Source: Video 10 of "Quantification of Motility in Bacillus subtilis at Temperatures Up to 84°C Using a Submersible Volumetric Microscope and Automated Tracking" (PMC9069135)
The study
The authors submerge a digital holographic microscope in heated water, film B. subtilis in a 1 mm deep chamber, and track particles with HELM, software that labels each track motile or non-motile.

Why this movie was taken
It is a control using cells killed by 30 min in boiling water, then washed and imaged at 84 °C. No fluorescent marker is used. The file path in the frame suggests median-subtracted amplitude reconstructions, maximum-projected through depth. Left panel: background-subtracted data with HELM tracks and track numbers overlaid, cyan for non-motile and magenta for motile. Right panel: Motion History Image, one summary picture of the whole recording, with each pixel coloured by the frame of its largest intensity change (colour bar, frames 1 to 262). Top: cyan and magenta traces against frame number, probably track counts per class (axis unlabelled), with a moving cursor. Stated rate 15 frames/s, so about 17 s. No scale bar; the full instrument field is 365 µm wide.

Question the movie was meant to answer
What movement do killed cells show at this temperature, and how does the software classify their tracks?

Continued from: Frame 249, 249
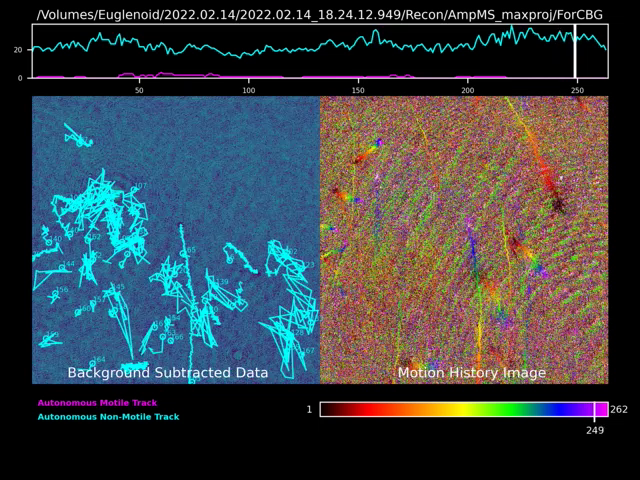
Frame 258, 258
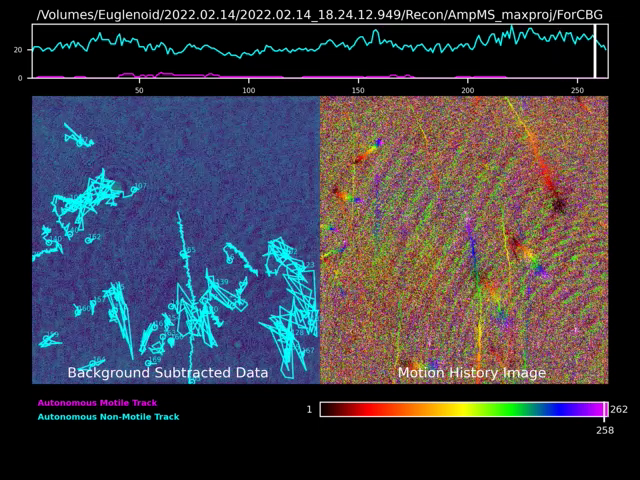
The dead cells still ride the same current as the recording nears its end, and none is classed motile. Over 0.6 s the body leading the central track advances about 14 µm if the panel spans the full field (roughly 23 µm/s), part of it in a single late step, so the higher rate is probably drift plus jitter. The unmarked rounded body near the lower edge also moves about 14 µm in nearly the same direction, keeping pace with it, which confirms that HELM misses a real drifting cell or clump. The slow drifter barely gains.

Much of the zigzag mass beside the ringed body disappears in steps, with no cells seen leaving, again pointing to false links. Tracks 144 and 156 also end, but so does a compact lower-edge track that matches a time-ordered smear in the summary image and probably followed a real slow body. The falling non-motile count therefore reflects lost tracks, false and real, rather than dead cells resuming or changing any activity.

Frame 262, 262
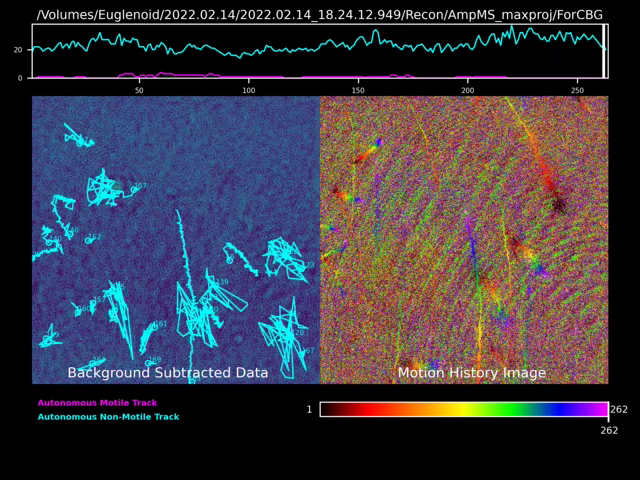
The dead cells end the recording as they began it, carried by the fluid with no sign of a working motor. In the last 0.27 s, the central track gains about 3 µm if the panel spans the full field (roughly 11 µm/s). The unmarked rounded body near the lower edge moves about 5 µm the same way, and the slow drifter barely changes.

The non-motile count falls towards 20 as tracks 163, 165 and 166, several lower tangles and more of the zigzag mass end within single frames, without cells visibly leaving. Too few frames remaining to start new tracks may contribute. The zigzags' loss exposes a wandering path near a time-ordered smear, so a slow real body may have been hidden there.

Overall, killed cells show Brownian jitter and flow of up to about 30 µm/s. HELM calls most tracks non-motile, but its few motile labels include real drifting bodies as well as probable false links.

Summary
Boiling should have stopped the flagellar motors of these *Bacillus subtilis* cells by collapsing the ion gradients and denaturing motor proteins, leaving Brownian jitter and transport by fluid or gravity. The movie (about 17 s) fits that. From clock 1 to 60, particle 2 drifted at roughly 13–20 µm/s (assuming the panel spans 365 µm), and the same body was then followed as track 61. By clock 85, separate bodies moved nearly in parallel, at up to about 30 µm/s by clock 108. Other bodies crept at about 1–4 µm/s in several directions: some sideways or obliquely along with the fast current, two roughly against it. Convection or layered flow is therefore likely. One current carried bodies until the end.

HELM's tracks were less steady than the particles. Zigzags jumped tens of micrometres around a large ringed body, and whole-field fringes came and went, so many tracks are probably false links. Motile calls peaked around clock 60 and stopped by about 218.

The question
The movie answers partly. Killed cells show jitter and drift: slow drifters creep a few µm/s or less, while others travel nearly straight at about 13–30 µm/s (clocks 60, 85, 108, 143, 203, 262). No track demands a working motor. HELM classed most tracks non-motile, about 15–37 at once against at most about four motile, if the traces are counts. Its motile labels included probable linking errors (clocks 14 and 48) and real bodies apparently drifting with the flow (clocks 60–169 and 203–217), one of them beside a non-motile track of the same speed and heading. A per-cell error rate cannot be read, because false links, recounted cells and missed bodies (clocks 249–262) distort the counts. There is no living comparison in this movie. In the paper's other movies, killed cells at 28 °C drift at only about 1–3 µm/s, and a clear body in the 84 °C movie not labelled as killed moves straight at about 9 µm/s, parallel to its neighbours, so drift must be removed there too.

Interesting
First, fast and slow bodies move at different depths. The paper's single-plane movie of killed cells at 84 °C shows two of these fast bodies and two of the slow drifters, and its scale bar supports the assumed scale to within about 5%. There the fast bodies pass through focus as specks about 2 µm across, too small to sink at 17–20 µm/s, while the slow drifters stay ringed and out of focus. Flow that varies with depth explains this better than differences in buoyancy. I am confident of the motion, less so of the flow's shape. Depth-resolved tracks with density-matched beads would map it.

Second, dead bodies match the 18.6 µm/s reported for *B. subtilis* swimming in liquid (PMC7298715), so speed alone cannot show life here. I am fairly confident. Living cells with paralysed motors (lacking both stators, *motAB* and *motPS*; PMC7595845) could be compared with swimmers at a temperature where they swim, subtracting bead-measured flow.

Third, the ringed body appears to travel about 150 µm over the movie, at a fairly steady 8–9 µm/s, with the fast bodies' heading; the zigzag mass shifts with it. It could be cells stuck together by denatured surface protein, or debris or a bubble. I am unsure it is cellular. Refocusing at its depth, DNA staining, and comparison with unboiled and cell-free samples would test this.

